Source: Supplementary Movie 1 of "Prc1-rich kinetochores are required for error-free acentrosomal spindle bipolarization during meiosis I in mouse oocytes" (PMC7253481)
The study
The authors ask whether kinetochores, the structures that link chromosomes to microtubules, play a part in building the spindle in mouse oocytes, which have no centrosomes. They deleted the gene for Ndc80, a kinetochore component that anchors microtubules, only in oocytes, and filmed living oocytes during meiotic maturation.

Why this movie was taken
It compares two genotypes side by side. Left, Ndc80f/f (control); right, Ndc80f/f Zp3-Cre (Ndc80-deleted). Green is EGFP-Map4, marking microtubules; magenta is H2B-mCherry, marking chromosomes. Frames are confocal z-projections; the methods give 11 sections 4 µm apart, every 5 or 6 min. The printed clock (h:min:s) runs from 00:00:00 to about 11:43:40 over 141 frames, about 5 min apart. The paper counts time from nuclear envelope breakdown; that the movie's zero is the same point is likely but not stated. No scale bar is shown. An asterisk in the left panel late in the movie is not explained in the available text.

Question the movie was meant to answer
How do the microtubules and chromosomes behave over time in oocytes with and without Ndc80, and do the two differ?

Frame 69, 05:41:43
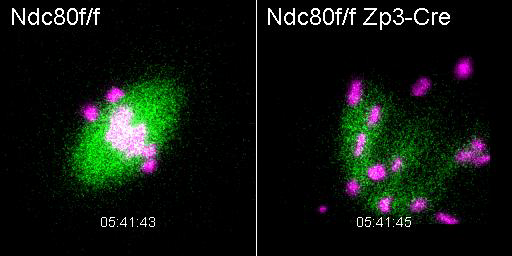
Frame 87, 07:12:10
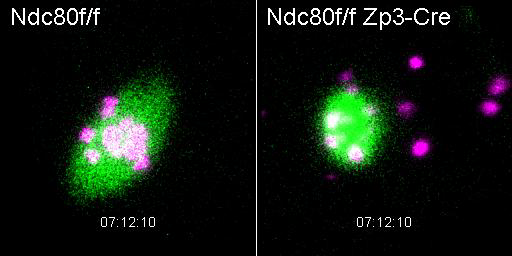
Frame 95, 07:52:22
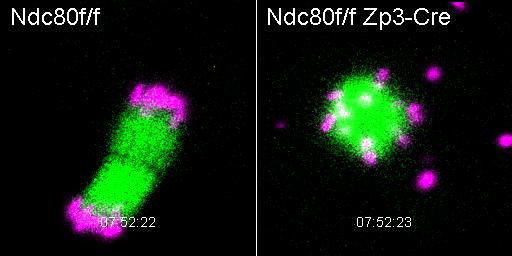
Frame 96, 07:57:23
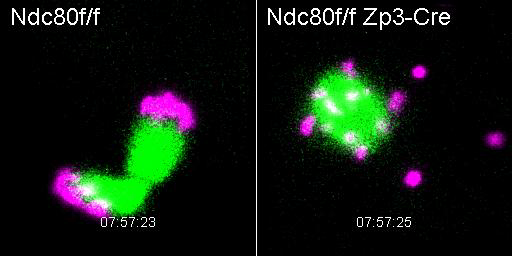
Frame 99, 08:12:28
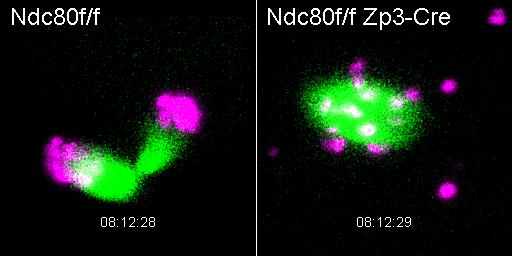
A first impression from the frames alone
Chromosomes clump as EGFP-Map4 bottoms out, then separate again, resembling the control's later exit from meiosis I but without segregation. Seen: EGFP-Map4 falls from about 5:16 to 6:07. Chromosomes then crowd into one U-shaped clump (6:21-6:27), a bright ball forms by 6:42, and separate bodies are visible again by about 7:22. The control shows a comparable order after anaphase: chromosomes compact into bars (8:12-8:42), then resolve into separate bodies by about 9:22 as a new array forms. Established: exiting cells lose Cdk1 activity and cluster chromosomes, and a weakened checkpoint can hasten meiosis I exit in mouse oocytes. Inference: the deleted oocyte may complete a meiosis I exit and meiosis II entry cycle about 1.5 h before the control, without two-way segregation. If so, lack of bipolarity by 5:16 may partly mean that too little time was available. Against this, the control's EGFP-Map4 brightens at anaphase while here it falls; a missing midzone could explain that, but so could plain collapse.

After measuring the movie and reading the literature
Eggs without Ndc80 leave first division early
The filmed mouse egg lacking Ndc80 dims, draws its main chromosome group into one clump and rebuilds a spindle as it leaves its first meiotic division about two hours before the control, something the paper itself plots in nine of nine such eggs and links to a missing checkpoint.

First, what was not tested: this oocyte carries no securin, cyclin B1 or Cdk1 reporter, and I found no APC/C block of plain Ndc80-deleted oocytes. Neither can be run from the files.

What is seen is real. In the one deleted oocyte of the main movie, microtubule signal falls by about two thirds between 5:16 and 6:07, while total H2B signal changes much less and the control is nearly flat. Chromosomes then crowd together: local H2B density rises about 1.4-1.9-fold by 6:27, depending on the starting frame. A bright ball forms by about 6:42, chromosomes separate again by about 7:22-7:37, and the ball lengthens into a spindle. The same measure detects the control's own anaphase at 7:42-7:47. One of one independent deleted oocyte, in Movie 5, repeats the contraction and bright ball about half an hour later, but its dimming is smaller and its H2B density does not clearly rise.

The best reading is that the oocyte leaves meiosis I early, without two poles, and goes on to meiosis II. The paper already says so. Fig. 1a prints this oocyte as 'Anaphase I'; Fig. 1b plots anaphase-telophase in 9 of 9 deleted oocytes from about 5.1-6.2 h, against about 6.8-8.8 h in 9 controls (by eye). Supplementary Fig. 2, titled 'precocious anaphase I', shows early securin loss (n = 9, 9) and loss of BubR1 and active Mad2. The Methods define anaphase onset by this very shrinkage and inward movement. Movie 3 is the same oocyte with transmitted light; its zero is 5:41:45 and cell boundaries form within the hour. The authors gave reviewers the missing checkpoint as the reason. The lead over the control is about 2 h, not 1.5 h. That checkpoint loss causes the early exit is well supported but correlative here.

One claim stays undecided: that spindles fail partly because time runs out. All 9 plotted controls are bipolar before any deleted oocyte exits. But Prc1-depleted oocytes become bipolar at about 7-8 h on average (n = 29), later than that exit, and the same group later used proTAME because early anaphase can hide such delays. That is a control worth doing, not a finding of this movie. Related acceleration is known for Spc24 RNAi and Mad2 heterozygotes. Nothing in the observation is left as new.

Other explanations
1. Plain collapse, death or phototoxic damage (about 0.02). Against: recovery into a bipolar spindle here; the paper reports stable bipolar MII spindles in 38 of 56 deleted oocytes, so 18 of 56 did not; compartments in Movie 3. 2. Focus loss, drift, bleaching or display scaling (about 0.01). Against: H2B sum changes little while green falls two thirds, then green recovers. Re-centring affects isolated frames. 3. MI spindle reorganisation without cell-cycle exit (about 0.02). For: no two-way segregation seen and no reporter in this oocyte. Against: sibling securin loss, compartment formation. As to cause: 4. Cyclin B2 loss. For: Hec1 knockdown, PMC3659288 (abstract only). Against: cyclin B2 intact, and overexpression does not rescue the spindle (five oocytes per group); whether it changes exit timing is not stated.
Time-shortage claim. Against: in Fig. 1b, 9 of 9 controls are stably bipolar by about 4.5 h, before the earliest deleted anaphase at about 5.1 h; one Ndc80deltaN/Nuf2deltaN add-back oocyte is bipolar-shaped by about 3:40-4:55, and Fig. 1e gives about 70% bipolar at 5.5 h with add-back against under 10% without (n = 21 and 23, bars by eye). For: Prc1 RNAi oocytes become stably bipolar at about 7-8 h on average (n = 29, Fig. 3b by eye), later than deleted oocytes exit.

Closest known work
Nearest, opened: PMC7253481 (source), same oocyte, event, timing and cause; nothing in the observation is left as new. Also opened: PMC5342138, Spc24 RNAi in mouse oocytes, same complex, earlier polar body extrusion (about 9 h against 11 h from IBMX release) with Mad2 lost from kinetochores; differs in RNAi and a weaker acceleration. PMC2082075, Mad2 +/- oocytes, polar body 33 min earlier, authors suggest too little time for attachment; differs in gene and in concerning attachment, not bipolarity. PMC12214816 (by keyword), same laboratory 2025, uses proTAME because early anaphase under MPS1 inhibition 'may have masked' a bipolarization phenotype; Ndc80-deleted oocytes expressing NDC80-WT or -9D were tested in proTAME, but a plain deleted arm was not found in the passages read. Not opened: PMC3659288 (abstract). What is left open, not new: whether extra time would rescue MI bipolarity without Ndc80.

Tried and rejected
Bleaching, focus and drift (rejected). Movie 3 as an independent repeat (rejected: same oocyte). The 1.5 h lead (corrected to about 2.0 h). A connected-component chromosome count was too sensitive to touching bodies, so local H2B density was used; that density measure did not clearly rise in Movie 5, where RMS spread did fall. Movie 5 +deltaN output was cut off in a check and re-run; its spreading after about 6:45 could be its own anaphase and was not pursued. Several rounded compartments in Movie 3, with scattered chromosomes over them, were noted but not resolved. My first version of this report gave the control green range as 125-157; it is 121-157 over frames 59-93.

